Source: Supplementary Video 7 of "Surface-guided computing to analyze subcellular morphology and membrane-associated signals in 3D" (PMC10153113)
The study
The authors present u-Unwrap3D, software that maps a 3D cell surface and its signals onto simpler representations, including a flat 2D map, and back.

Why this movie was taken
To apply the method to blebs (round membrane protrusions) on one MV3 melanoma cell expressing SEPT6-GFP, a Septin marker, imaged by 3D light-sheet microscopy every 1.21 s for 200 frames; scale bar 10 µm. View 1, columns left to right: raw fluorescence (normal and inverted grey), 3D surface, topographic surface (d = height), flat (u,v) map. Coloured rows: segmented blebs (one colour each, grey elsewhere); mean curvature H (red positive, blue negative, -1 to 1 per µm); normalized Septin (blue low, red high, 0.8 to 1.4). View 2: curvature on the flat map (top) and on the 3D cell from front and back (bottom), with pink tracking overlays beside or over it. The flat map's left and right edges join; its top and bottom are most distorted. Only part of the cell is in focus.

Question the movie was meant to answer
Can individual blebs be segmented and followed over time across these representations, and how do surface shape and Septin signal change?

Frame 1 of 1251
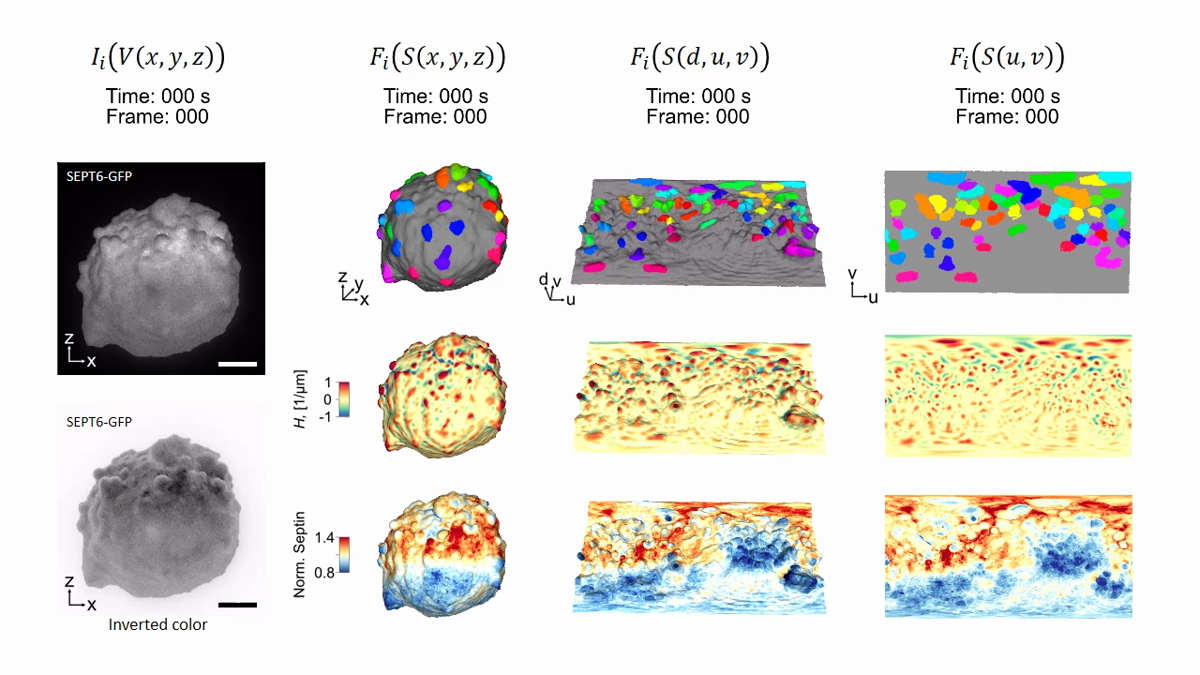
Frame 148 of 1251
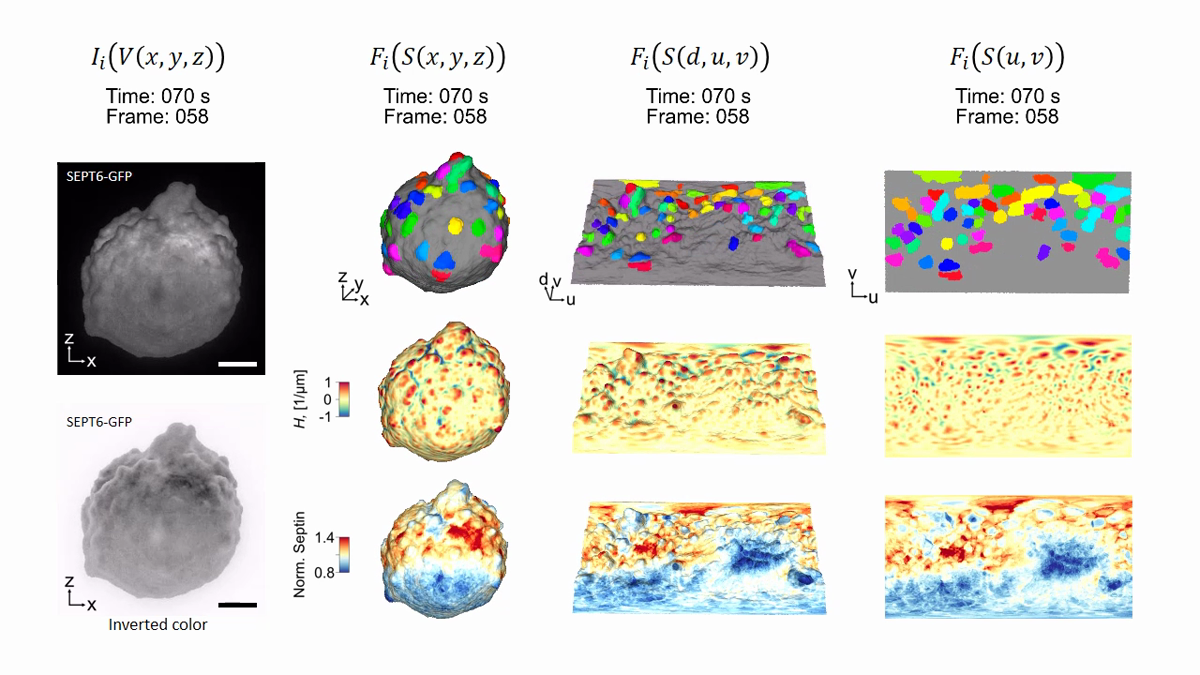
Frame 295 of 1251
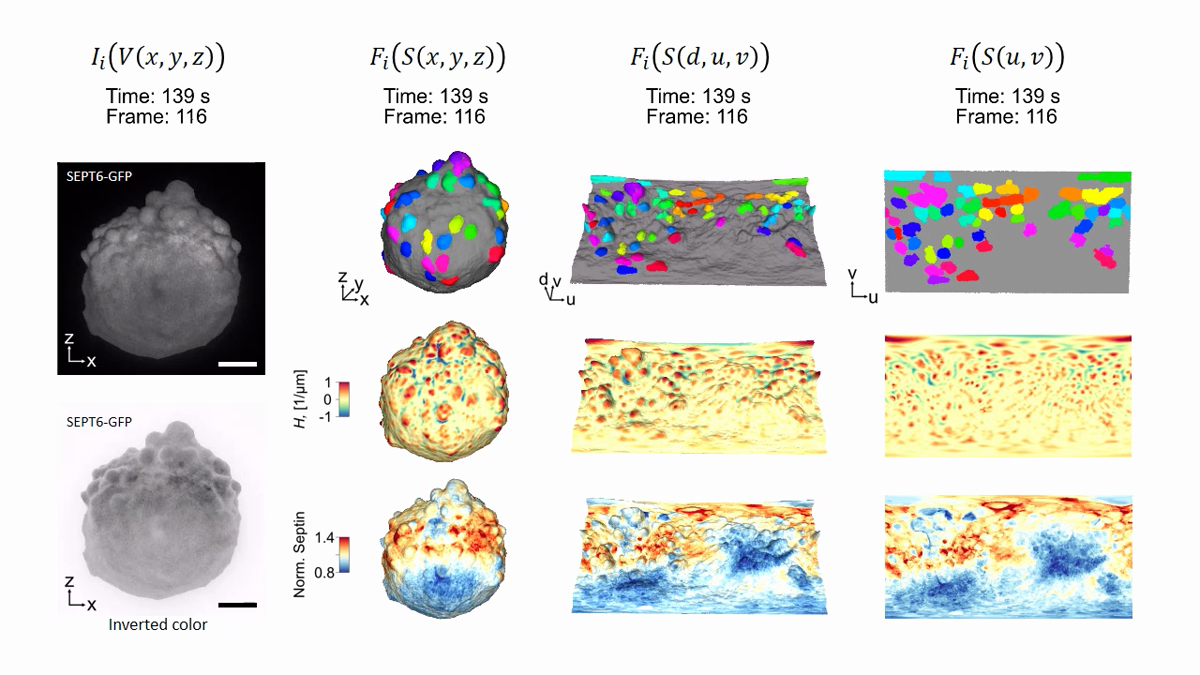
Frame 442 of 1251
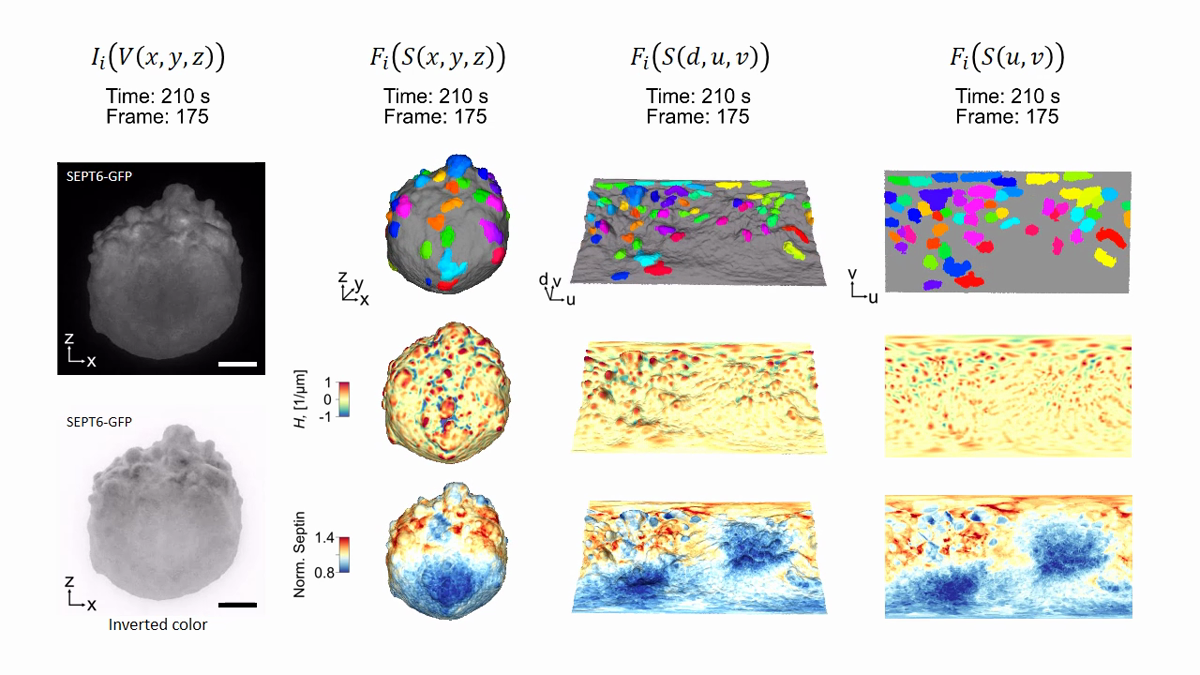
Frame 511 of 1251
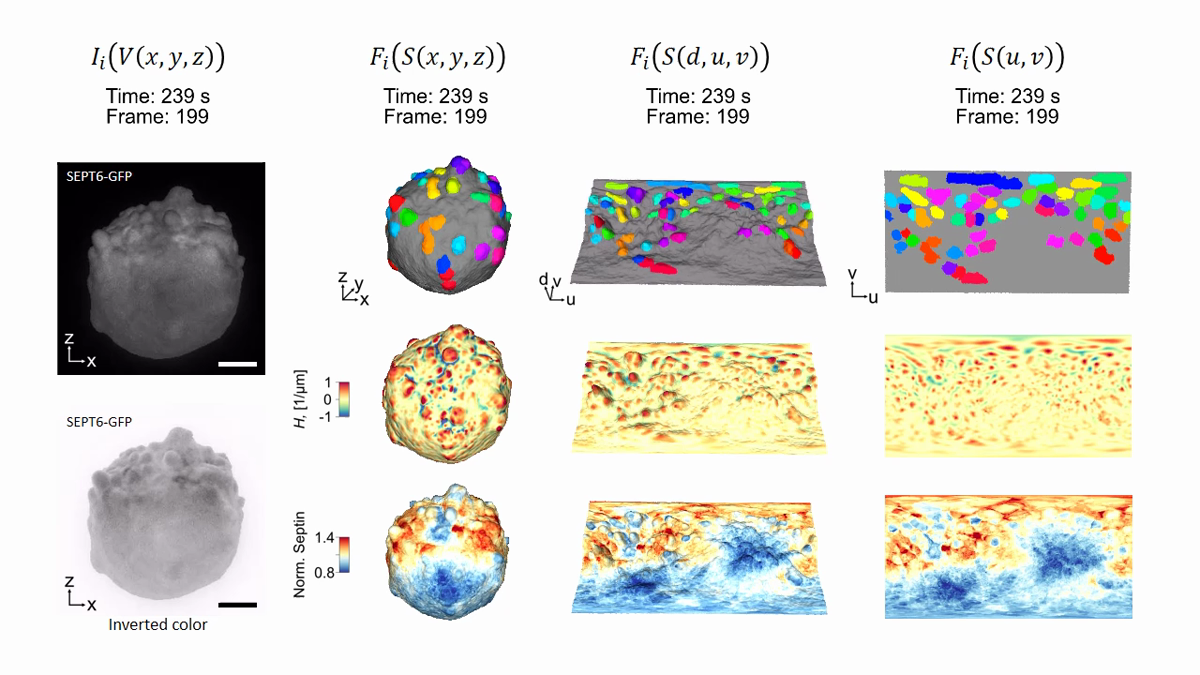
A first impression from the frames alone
Septin falls transiently as each crown bleb expands, then recovers. The notes report normalized Septin falling from about 1.15 to 1.05 at peak curvature and recovering within about 15 s, averaged over 70 sharp blebs. Earlier melanoma work links Septin to bleb-generated curvature, so an immediate drop at maximal dome curvature suggests that Septin assembly follows inflation or favours necks and retracting membrane. Dilution of an existing coat, and inclusion of less cytoplasmic fluorescence beneath a small dome, are strong alternatives.

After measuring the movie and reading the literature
Septin signal dips as each bleb inflates
In 183 of 197 sharp bleb events on the in-focus part of one melanoma cell, the Septin signal on the dome fell as the bleb rounded up (about 7% on average) and mostly returned by 8-16 s, which the source paper already reports and plots.

The test that would give the cause, a membrane or cytosolic volume marker in the same blebs, cannot be run on this movie, and no second Septin cell was available. What follows is one cell, in-focus surface only.

When a bleb inflates, the Septin signal on its dome drops and then returns. In 197 sharp events aligned on peak curvature, dome Septin went from 1.105 to 1.030 and back to 1.094 by 8-16 s. It fell in 183 of 197 events and in 52 of 53 map tiles on average. The dip deepened with curvature, was about half as deep in a close ring, and was almost gone farther out. Aligned on area, 353 events gave 1.087 to 1.069, the same size as Fig 4f. Random times gave a small background, at most about 0.008, just significant in the larger set. Out-of-focus peaks gave no dip (n=104), perhaps because contrast is lost there. The observation is confirmed.

The meaning is open. Septin followed curvature without a resolved lag and was no higher in retraction than in inflation at matched curvature. Ring and off-bleb signal fell as well, so neither a delayed assembly step nor a gain at the neck during the dip is supported. Domes starting with more Septin lost more, beyond what sorting gives at random times. That fits a dome leaving its cortical coat. It also fits geometry: Septin is the 95th percentile over a 1 um inward path, and a small dome holds less bright cortex within the blur. Simple conservation of all sampled signal is unlikely, since area in Fig 4f rises about 55% while Septin falls under 2%; dilution of a coat over a cytosolic background remains possible.

The finding is not new. The source paper states that Septin decreases as the bleb expands and the membrane detaches from the cortex, reaches a minimum at maximum size and recovers in retraction, and Fig 4f plots it for 545 events. Fig 3 and Extended Fig 4 add no Septin time course. That expanding blebs lack F-actin and rebuild cortex before retracting makes it expected. The group's earlier Septin paper could not be opened.

One modest caution remains. The paper reads the later rise as recruitment, with a small overshoot. My events show none: a slight deficit when aligned on curvature, zero when aligned on area. My decoding is coarser and my events differ, so this does not overturn the published curve.

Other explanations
1. Optical and sampling geometry, about 30% as main cause: Septin is the 95th percentile along a 1 um inward path, so a small dome holds less fluorescence and less bright cortex within the blur. For: zero lag, no hysteresis, deeper at higher H; ring falls too. Against, weakly: the dip varies fivefold with starting Septin beyond the random-time value, but loss of a bright underlying cortex from the path would do the same. Not testable without a marker.
2. Passive dilution of a conserved coat, about 15%: for, signal falls as area rises. Against the simplest form: in Fig 4f area rises about 5.0 to 7.8 um2 while on-bleb Septin falls about 1.3-2% (my reading), so area times signal rises; but the signal includes cytosol and the area is that of the box, so coat dilution is not excluded.
3. Display, drift, bleaching or regression to the mean as the whole effect, under 3-5%: random-time values are at most about 0.008 for the dip and 0.015 in the top quartile.
These are not exclusive; weights name the main cause.

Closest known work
Nearest: PMC10153113 (opened), the source paper: same movie, same dip and recovery, same detachment explanation. What is left as new is only a check: no hysteresis at matched curvature, and no overshoot in my event sets.
PMC10120750 (opened in part): arXiv version, same text.
PMC10881276, Weems 2023 (tried, not in the open collection; known through the source text and the opened commentary PMC10753850): bleb curvature enriches Septin, pulses follow bleb cycles; I could not check for an expansion-phase dip.
PMC4110400 (opened in part): expanding blebs lack F-actin and rebuild cortex before retraction; actin, not Septin.
PMC7817837 (opened in part): expanding and retracting blebs differ in cytoplasmic fluidity and cortex reassembly; not Septin.
PMC13213987 (abstract opening only): invaginations at the bleb base gather curvature-preferring proteins; not Septin domes.
Gilden 2012, Septin in membrane retraction: seen only as a citation in the search listing of PMC9246257; not read.

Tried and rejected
Delayed Septin assembly: not supported; no resolved lag in cross-correlation and no hysteresis at dome or ring. Neck gain during the dip: not supported; the ring, the off-bleb region and the surround of curvature troughs fall, and trough centres do not change; rings in (u,v) pixels only approximate necks. An earlier remark that the published overshoot might come from area alignment did not hold: my area-aligned events show none either. Could not be run: membrane or volume marker, total dome Septin, repeat in another Septin cell.

